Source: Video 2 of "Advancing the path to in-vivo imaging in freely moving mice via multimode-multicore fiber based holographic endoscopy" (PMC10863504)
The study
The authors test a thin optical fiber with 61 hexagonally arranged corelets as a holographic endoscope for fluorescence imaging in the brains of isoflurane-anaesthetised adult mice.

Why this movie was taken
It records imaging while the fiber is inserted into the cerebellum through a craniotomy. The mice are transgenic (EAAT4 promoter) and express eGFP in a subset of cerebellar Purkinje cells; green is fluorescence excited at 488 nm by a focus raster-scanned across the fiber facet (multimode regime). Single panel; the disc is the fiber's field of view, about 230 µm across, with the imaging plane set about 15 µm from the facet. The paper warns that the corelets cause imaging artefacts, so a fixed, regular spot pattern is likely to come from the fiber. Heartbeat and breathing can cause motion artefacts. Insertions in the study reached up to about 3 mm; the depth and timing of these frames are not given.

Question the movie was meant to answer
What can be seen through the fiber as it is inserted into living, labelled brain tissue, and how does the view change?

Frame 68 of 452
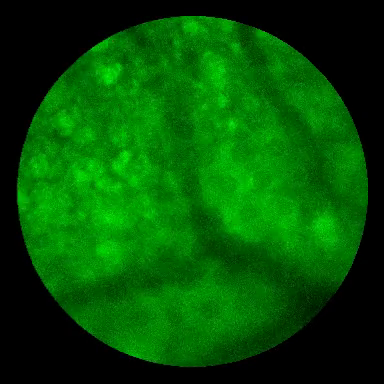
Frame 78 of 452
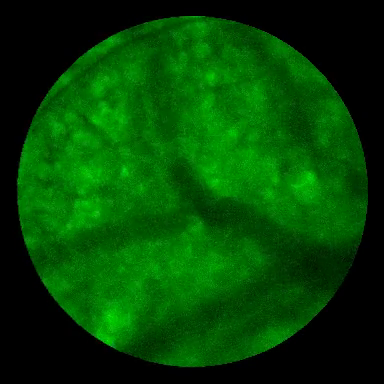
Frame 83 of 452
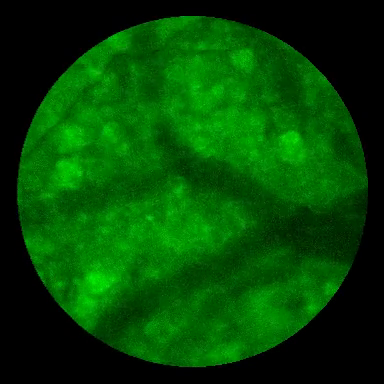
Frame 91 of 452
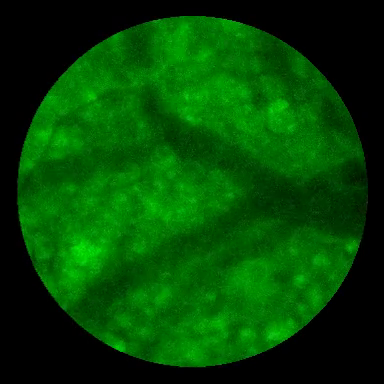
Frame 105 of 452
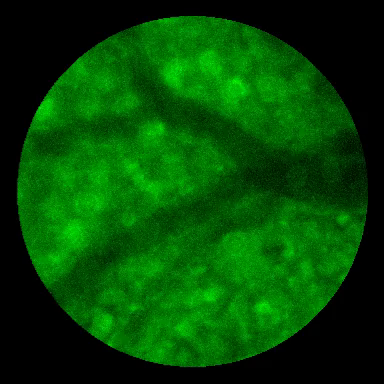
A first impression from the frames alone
The same vessel-like network stays recognisable through a long sideways slide, suggesting that the fiber skated along or dimpled the surface more than it penetrated. Seen: the Y-shaped network and its lower trunk cross much of the field in steps between about 68 and 177, with their branching and fairly clear edges preserved. Established: the imaging plane is only about 15 µm beyond the facet. Inference: had the fiber advanced axially through the tissue by a distance similar to the slide, a superficial network should have defocused or been passed. Its persistence suggests that the tissue was displaced ahead of the facet, with sideways sliding and perhaps dimpling, and that penetration came later if at all. Absorption shadows can remain visible over tens of micrometres, which limits the argument.

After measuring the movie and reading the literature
Blunt fiber pushes vessels sideways during insertion
As a blunt imaging fiber is lowered into the cerebellum of an anaesthetised mouse, the same branching blood vessels glide about 0.2 mm across its view in steps of roughly 10 micrometres, a large sideways shift that the authors mention only in general terms, as tissue displacement, and the movie cannot tell how far the fiber had also gone in.

The branching dark network is real, and the authors print it as blood vessels in Fig. 4(e). From frame 68 to 176 it shifts 201 µm relative to the fiber, in steps whose clearest examples are 9-10.5 µm, with a still period around 111-146. Fixed fiber spots, noise and heartbeat do not do this.

The slide repeats in the only other in-vivo movie: in Video 3 a thick vessel crosses about 210 µm, in similar steps and nearly the same direction. So 2 of 2 insertions show it. The cause of the sideways direction is untested: tilt, surface slope and operator moves all remain, and late reversal in both movies speaks against fixed tilt alone.

Does this mean that the fiber skated more than it penetrated? The decisive tests, a stage log, side view or histology, are not available. The first reader's premise, that vessels should soon defocus beyond a 15-µm working distance, is weak: at NA 0.1 depth of focus should be many tens of micrometres (inference), and vessels can persist as shadows.

The cells between vessels give a partial test. I compared vessel-free patches with a synthetic sideways shift of equal size. In Video 2, 8 of 12 moving pairs keep their cell pattern about as well as pure sliding would, including 3 of 3 over 130-166. Four of 12 do not; the clearest is 105-119, where 10 µm of movement drops the match to 0.42 against 0.73 expected. In Video 3, 13 of 13 pairs fall below control while the vessel stays recognisable. So part of Video 2 looks like one sheet of tissue sliding past, but this is not general. Changing cells may mean advance, compression or shear; I cannot separate them. Sliding is supported; 'more than it penetrated' is not shown.

The source paper already reports the general point: its Discussion says tissue displacements were seen during insertion because of the fiber's 280-µm diameter, and proposes a thinner, angled fiber. It gives no size, direction or steps. Related work states that straight-view fibers displace the cells under view (PMC10798506) and stress the tissue beneath the facet (PMC10076269); wider wires dimple more and tips can slide under tilt (PMC8323825). What is left is a measurement: about 200 µm of sideways shift at the facet in each of two movies, useful as a caution when reading depth from such recordings.

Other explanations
1. Tilt between fiber axis and travel axis giving a fixed lateral shift per advance, with real penetration (about 0.4 as contributor, overlapping the best explanation). For: step size and direction nearly shared by 2 of 2 insertions. Against as sole cause: steps shrink to about 3-10 µm later in Video 3 and direction reverses late in both movies; unlogged stage moves could explain both.
2. Pure surface skating or dimpling through frame 177 (about 0.15). For: 8 of 12 Video 2 pairs match pure translation. Against: 4 of 12 do not, and 13 of 13 in Video 3 do not; compression could mimic turnover.
3. Ordinary penetration with vessels as shadows in a long depth of focus and little true sliding of cells (about 0.15). For: NA 0.1 and Video 3 turnover. Against: the 130-166 stretch in Video 2.
4. Deliberate lateral repositioning (about 0.1): no log excludes it; the paper calls it insertion.
5. Fiber artefact, heartbeat or breathing (<0.02): corelet spots stay fixed while vessels move; motion is stepwise and one-way over 68-176, with a still plateau.

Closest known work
PMC10863504, the source (opened), is nearest: reports tissue displacement from the wide fiber. Left as new: only the sizes, steps and cell-pattern comparison.
PMC10798506 (opened): straight-view fibers deform and displace the cells under inspection, with a simulation; no lateral vessel track.
PMC10076269 (opened): strong stress beneath a straight-view fiber, 6-µm steps alter vessel flow, tissue speed not derivable from stage speed; measures flow.
PMC8323825 (opened): rat dimpling depth linear with wire diameter up to 100 µm; tips may slide on the membrane under tilt; no view from the tip.
PMC7011942 (opened): lateral tissue displacement to about 35 µm during electrode insertion, absolute rather than relative to the probe.
PMC6249210 (opened): live imaging during fiber penetration; no slide in passages read.

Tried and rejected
Whole-disc fine-texture decay as proof of axial travel: weakened, since locally shifted windows recover much of the match. An earlier reading that cells turned over steadily across 82-112 was dropped: successive pairs over 78-109 match their controls (5 of 5), so the change is concentrated at 105-119. The two early low pairs (67-79) may be contaminated by visible corelet spots. Preserved cells as a general feature: rejected by Video 3. Limits: Video 3 control used the Video 2 noise level; one Video 3 pair has only 9 windows. Texture size showed no clear change (4.9-5.9 µm). An earlier draft said the paper does not mention displacement; reading the Discussion showed that it does.

